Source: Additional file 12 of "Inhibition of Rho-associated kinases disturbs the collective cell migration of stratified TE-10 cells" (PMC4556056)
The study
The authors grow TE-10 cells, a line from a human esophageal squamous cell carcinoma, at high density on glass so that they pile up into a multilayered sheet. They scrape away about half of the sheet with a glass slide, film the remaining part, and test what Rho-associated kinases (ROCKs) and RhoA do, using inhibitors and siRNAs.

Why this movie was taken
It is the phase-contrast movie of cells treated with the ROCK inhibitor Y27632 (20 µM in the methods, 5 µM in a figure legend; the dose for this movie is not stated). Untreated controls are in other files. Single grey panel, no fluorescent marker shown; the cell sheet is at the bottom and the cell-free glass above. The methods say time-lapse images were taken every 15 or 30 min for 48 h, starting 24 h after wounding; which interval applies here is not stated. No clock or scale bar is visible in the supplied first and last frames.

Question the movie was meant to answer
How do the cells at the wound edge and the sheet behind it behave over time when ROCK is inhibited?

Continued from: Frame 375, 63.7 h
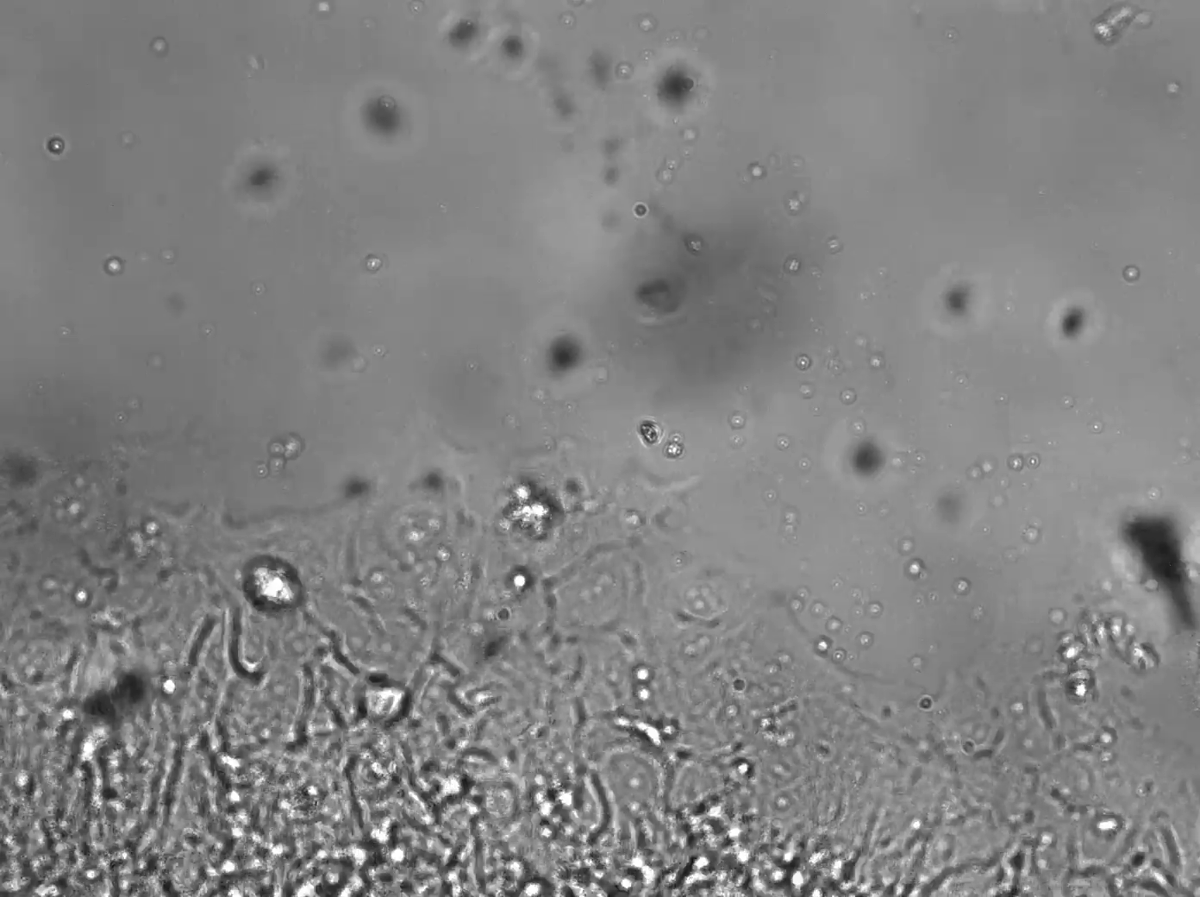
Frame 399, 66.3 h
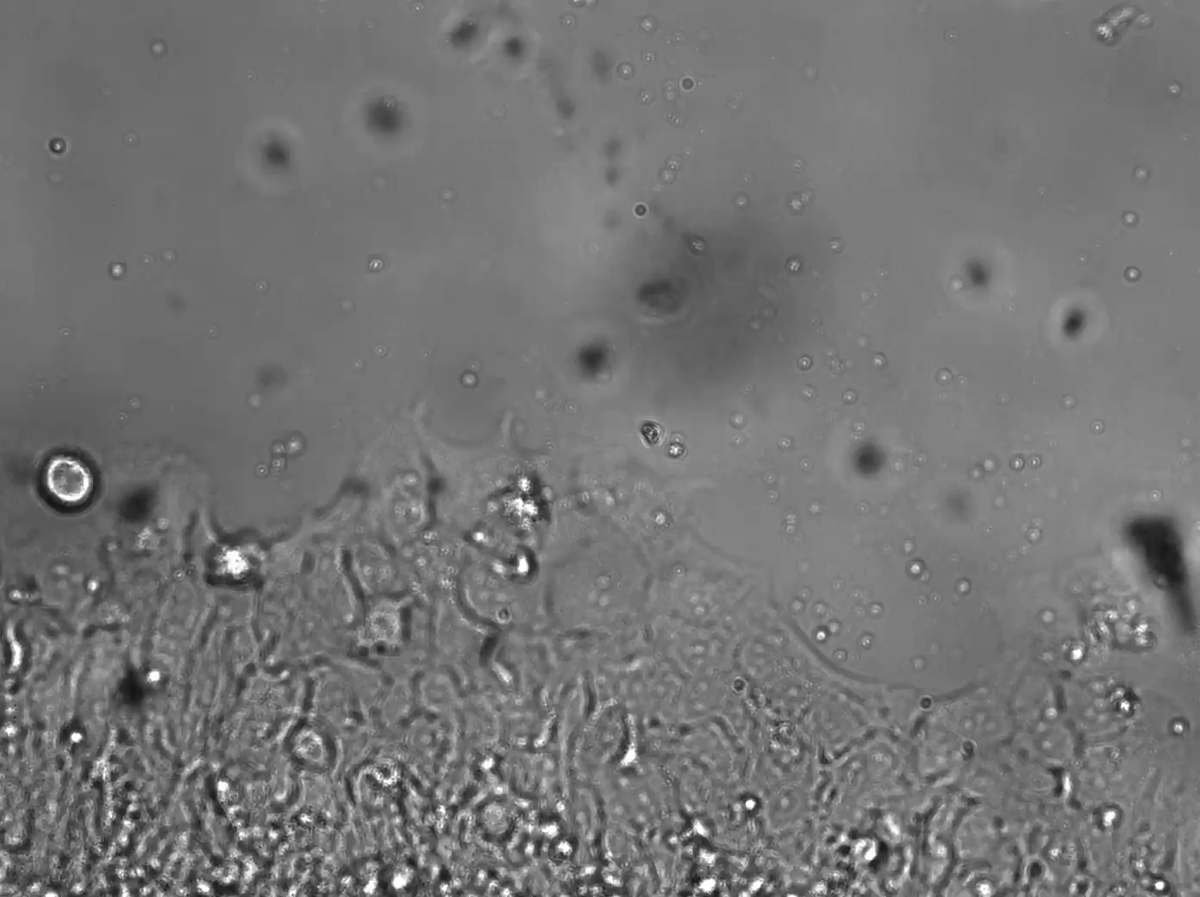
A flat marginal cell next to, and partly under, the long-rounded cell is most likely dividing. The compact body is unchanged until 65.0 h; by 65.4 h a bright arm runs from it along the front, by 65.8 h there are lobes on both sides, and by 66.3 h it is compact again with tails. The arms are easily read as the rounded cell reviving, but the paired H2B-GFP movie shows its condensed chromatin as a separate spot, with one extra bright mass beside it at 65.3 h, two at 65.8 h and a small new nucleus at 66.3 h, where a dim interphase nucleus had been. The neighbour therefore probably rounded, left arms as retraction fibres and split, jostling a dead cell lying on it. The deeper concavity in the adjoining border would follow from that cell drawing in.

At the far left, a marginal cell goes from flat to polygonal by 65.8 h and spherical by 66.3 h, probably entering mitosis. The cell between ridges gives two bright bodies at 64.6 h and is flat within about an hour, consistent with division. Another polygonal cell now draws in nearby. Nearer the crowd, one cell has held a chromosome plate since 63.7 h without separating, so not every mitosis is quick.

Beside the clustered body, a faint lamella bows between two outlying points slightly ahead of the former fringe, so front movement is locally opposed. The refractile crowd thins further, though focus probably contributes.

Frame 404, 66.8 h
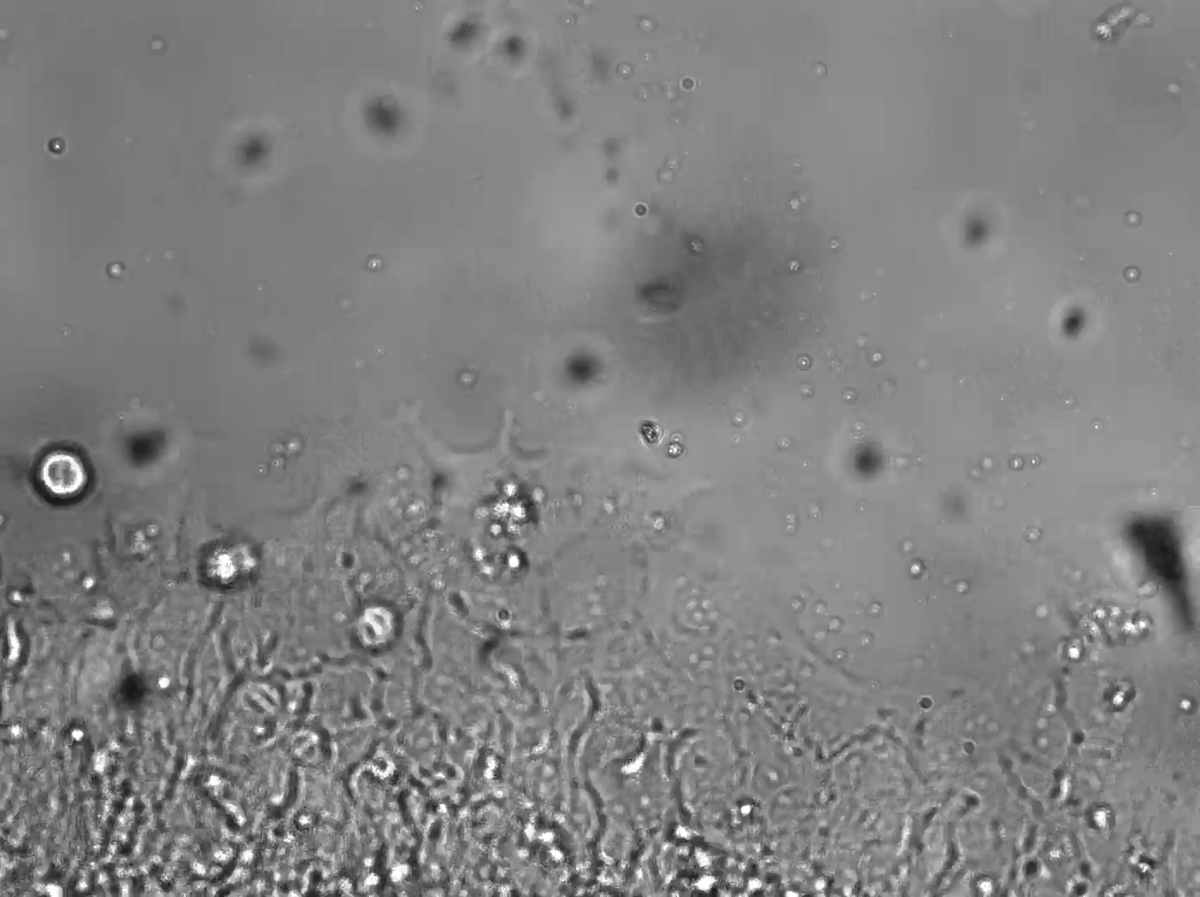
Several TE-10 cells are now in or near mitosis. The polygonal cell behind the left front, which was only drawing in at 66.3 h, is a smooth sphere with parallel bands half an hour later; the paired H2B-GFP movie shows a single plate, so its chromosomes are aligned but not yet separating. The far-left sphere has gained a central bar, which strengthens the reading of mitosis over death. Similar bands appear in a flatter cell nearby, which also holds a plate, so it is in mitosis with little rounding. Rounding this fast despite Y27632 again suggests that osmotic pressure with residual ROCK, or another myosin activator, suffices; separation is not yet seen in these cells.

Around the long-rounded cell the arms are gone and a paler lobe lies beside its compact core, with its condensed chromatin unchanged. The deep concavity there fades as well, which fits the newly divided neighbour respreading, although softer edges here, and in the right-hand bay, could reflect focus. Beside the clustered body, the lamella keeps its sharp arc between the same outlying points without advancing, so tension still shapes the margin locally.

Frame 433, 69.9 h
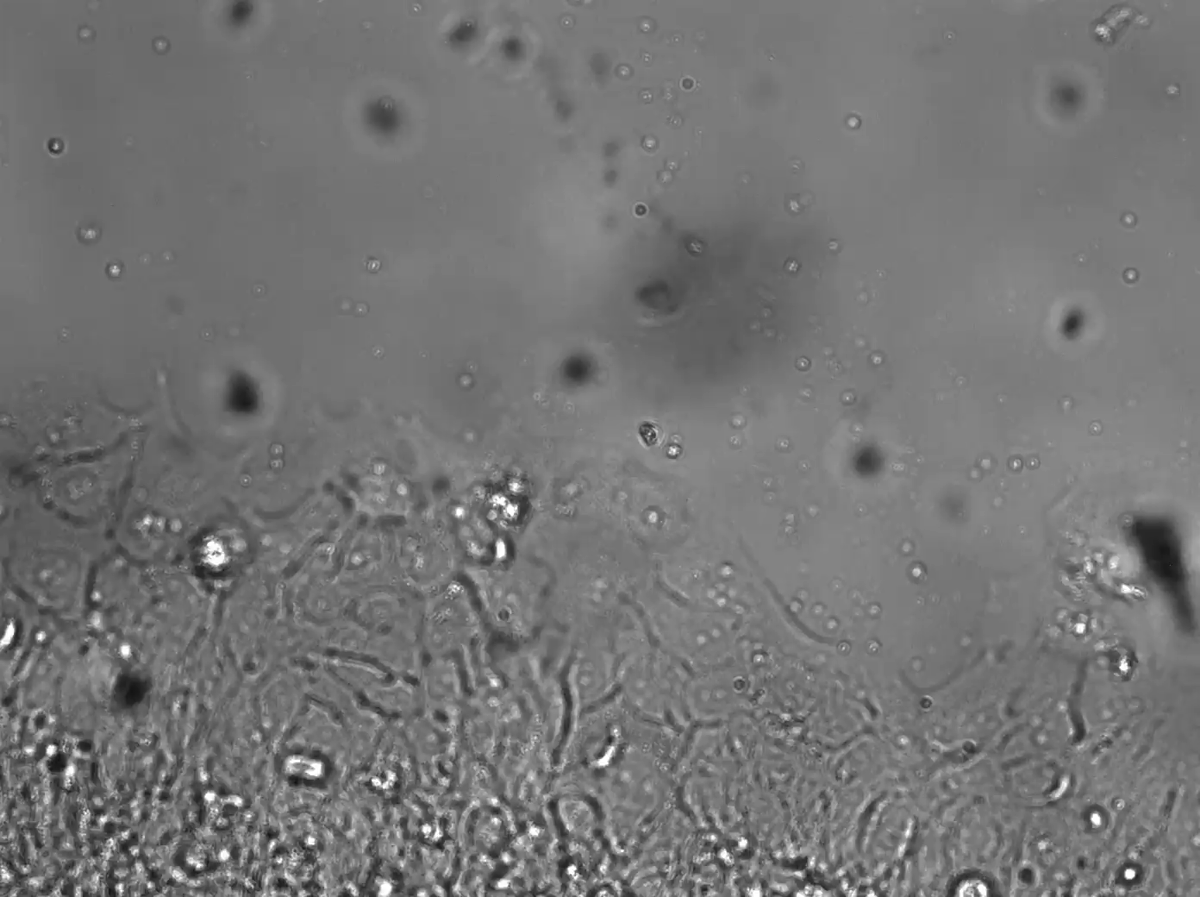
Most of the mitoses I left open now go through cytokinesis, so Y27632 is not preventing furrowing in these TE-10 cells. The far-left sphere pinches into two joined bodies between 67.3 and 67.9 h, softens by 68.4 h and is flat and granular by 68.8 h. The banded sphere becomes a two-ended block at 67.3 h, then two small angular bodies, and is flat by 68.4 h. A third cell between them and the crowd rounds by 67.9 h, is a bright pair at 68.8 h and is flat by 69.3 h. RhoA probably drives furrowing through residual ROCK or other effectors. The flatter banded cell's outcome is lost among angular bodies.

One cell is much slower. The two-ended cell near the crowd at 69.9 h is the one that has held a chromosome plate since 63.7 h in the paired H2B-GFP movie; its chromatin only now stretches into two unequal parts, after a metaphase of about five hours.

Respreading also moves the margin: the far-left daughters, joined along a dark ridge, now cover glass beyond the former fringe. Elsewhere advance is slight. The lamella arc beside the clustered body fades late, while sharp concave edges persist in the bay, suggesting tension. The long-rounded cell stays compact above a forked ridge. The refractile crowd keeps thinning, though focus may contribute.

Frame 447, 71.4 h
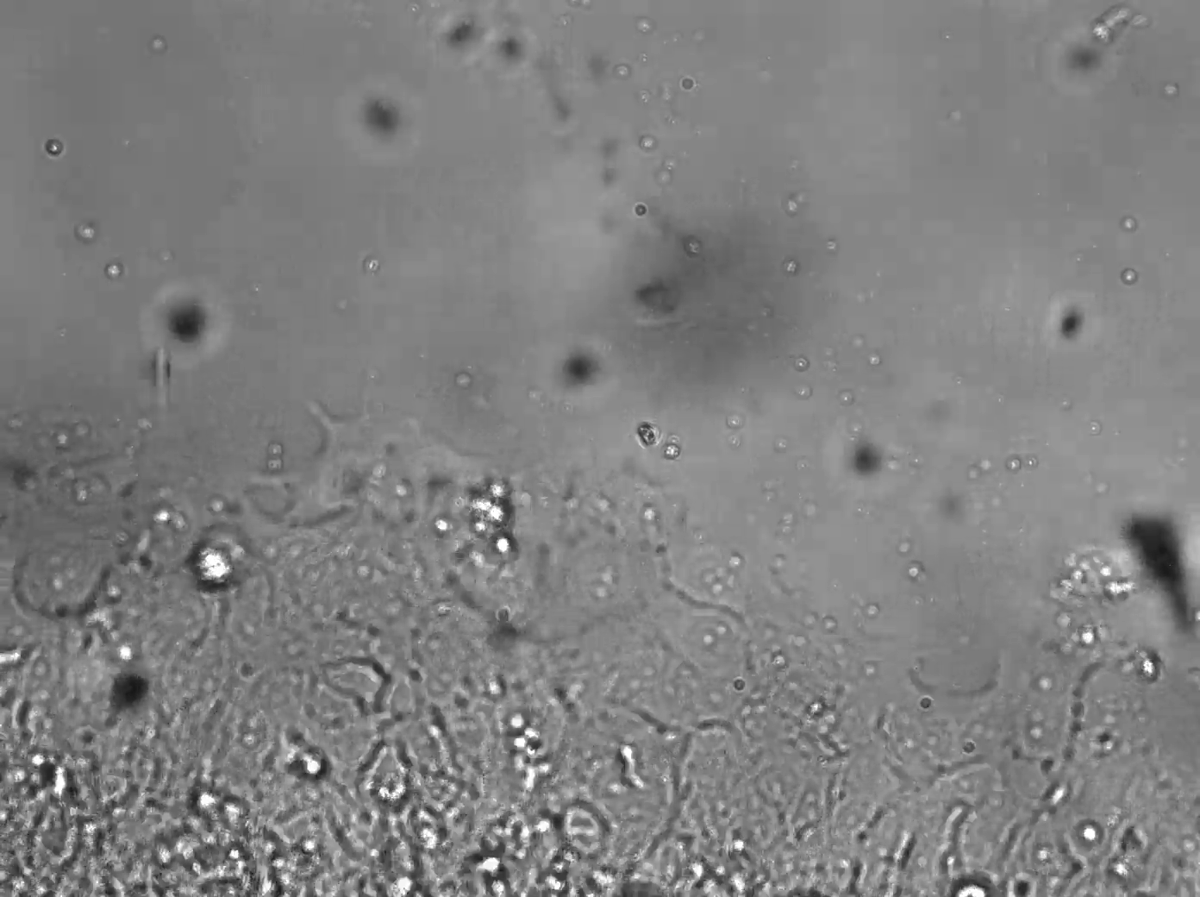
The front TE-10 cells are pulling as well as spreading, so some contractility persists. By 70.4 h the border beside the long-rounded cell is a taut, dark arc with ridges fanning back from it, suggesting actomyosin tension between anchored neighbours. Toward the clustered body, a faint cup-shaped edge becomes a sharp fork by 71.2 h: two thin arms reach onto the glass with a concave edge between them. By 71.4 h one arm has largely faded and the other is fainter. They could be brief protrusions or retraction fibres, and a focus shift may contribute; either way the fork leaves no secured advance.

Near the crowd, the slow two-ended cell breaks into two irregular bright bodies by 71.2 h, and its chromatin is in two separate, unequal masses in the paired H2B-GFP movie. By 71.4 h only one smaller bright body remains and the two masses lie almost touching. The furrow may therefore be regressing, which would leave a binucleate cell, as weakened RhoA-ROCK signalling could cause; daughters that simply moved together are not excluded. The long-rounded cell stays compact, and the crowd does not advance.

The dark debris above the left front drifts outward after 70.6 h, so my distances there should not rest on it; particles beside the front stay put and support only modest advance.

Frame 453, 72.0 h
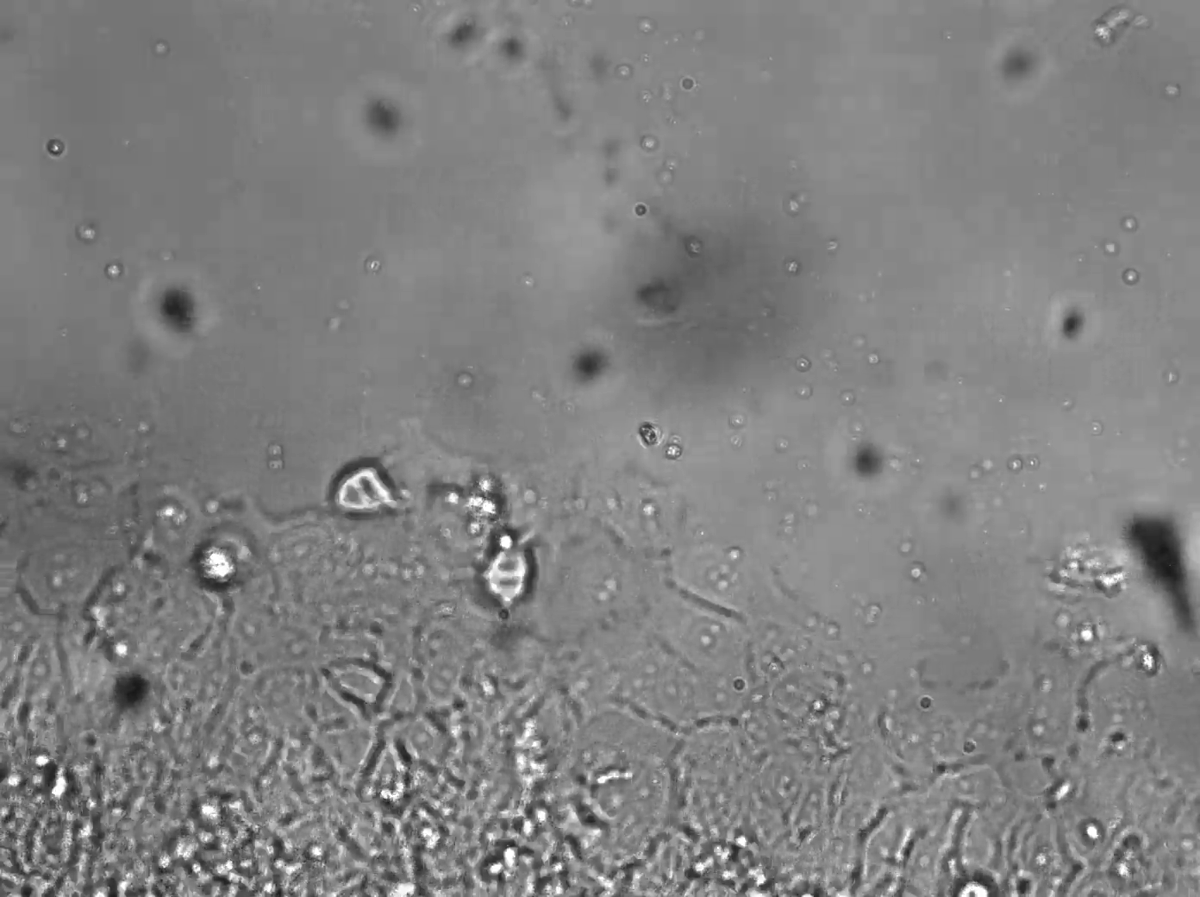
Two TE-10 cells at the front have rounded up into mitosis within about half an hour. One draws in at the edge where the fork stood and now contains oblique bars; the other, just behind the clustered body, is a tapered body crossed by two parallel dark bands. In the paired H2B-GFP movie each holds a single chromosome plate, so both are in metaphase and neither has begun to separate. The fork I called brief protrusions was therefore more likely a marginal cell beginning to retract. Its withdrawal uncovers glass and leaves a concave border running to the long-rounded cell, so mitosis itself can set the front back until daughters respread.

Near the crowd, the smaller bright body is gone, and the slow cell's chromatin now forms one elongated mass, consistent with flattening as a binucleate cell. Large flat cells show distinct polygonal borders, so junctions appear to persist. The crowd does not advance. Over these 48 h the thin margin gained roughly three nuclear diameters while cells kept dividing. In two vehicle-control fields the front gained about four to eight, and the thick layer came with it. This supports a role for ROCK in carrying the stratified sheet forward, although the fields are few and differ in starting shape.

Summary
TE-10 cells hold together as a stratified sheet. Edge cells spread on the glass, probably through Rac-driven actin assembly, and junctions link them to followers; RhoA-ROCK normally adds myosin II tension for retraction and coordinated pulling.

At 24.0 h a thick, refractile crowd lay close behind a ragged thin fringe. From about 30 h the marginal cells flattened and the thin zone widened while the crowd lost ground. Lamellae repeatedly advanced and withdrew: a bay deepened from about 31 h and filled by 35.3 h. Short-term advances were often lost, but the net gain is clear: by 72.0 h the textured margin was roughly three nuclear diameters farther out along the front. Concave borders (46.0, 53.6, 70.4 h) suggest remaining tension. Divisions recurred, especially at 38–48 and 58–70 h. By 72.0 h large, flat, joined cells occupied former crowd territory.

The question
The edge spreads slowly and unevenly as a joined thin layer, without clear breakaway of single cells, while the thick sheet behind thins and does not advance with it. Nuclei in the paired H2B-GFP movie of this field agree: those near the front move outward, those in the crowd hardly move. Vehicle controls behave differently. In two control fields the front gained about four to eight nuclear diameters over the same 48 h, the crowded layer moved forward behind it, and control nuclei well behind the front mostly moved forward too. So ROCK inhibition most probably uncouples spreading at the edge from advance of the multilayer as a unit. Limits: few fields, different starting shapes, unstated dose, no scale bar (equal magnification is assumed), and focus changes that affect apparent crowd thickness. Images are about 30 min apart and each is repeated over several frames, so the 54.4 h stillness is one repeated exposure.

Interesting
Most divisions finish in the drug. Marginal cells round, align chromosomes, pair and respread, often within two or three hours, as at 40–42 and 66.3–68.8 h, and rounding at 72.0 h uncovered glass. I am confident of division and unsure of mechanism: residual ROCK may power the furrow, and citron kinase is better established at the midbody, in late cytokinesis [PMC4821246]. Phospho-myosin staining, citron kinase knockdown and counts of binucleate cells against controls would test this.

Some mitoses go wrong. One marginal cell split three ways at 61.2 h. One near the crowd kept its plate from 63.7 h for about five hours, then separated unequally and possibly failed cytokinesis. One left-front cell rounded at 45.5–46.4 h, held a plate for over four hours, never separated it, and shrank to a dense bright mass from 54.6 h; arrest followed by death is likely, and the arms around it at 65.4 h were probably those of a dividing neighbour. A control field also contains large paired nuclei and cells with condensed chromatin, so these defects may belong to the cell line. Counting mitotic durations and outcomes in both conditions would decide.

The crowd may destratify, with upper cells inserting into the basal layer and feeding the flat margin. This is plausible, but focus, cell loss or simple stretching could also contribute. Confocal z-stacks of mosaically labelled cells, with and without Y27632, would test it.

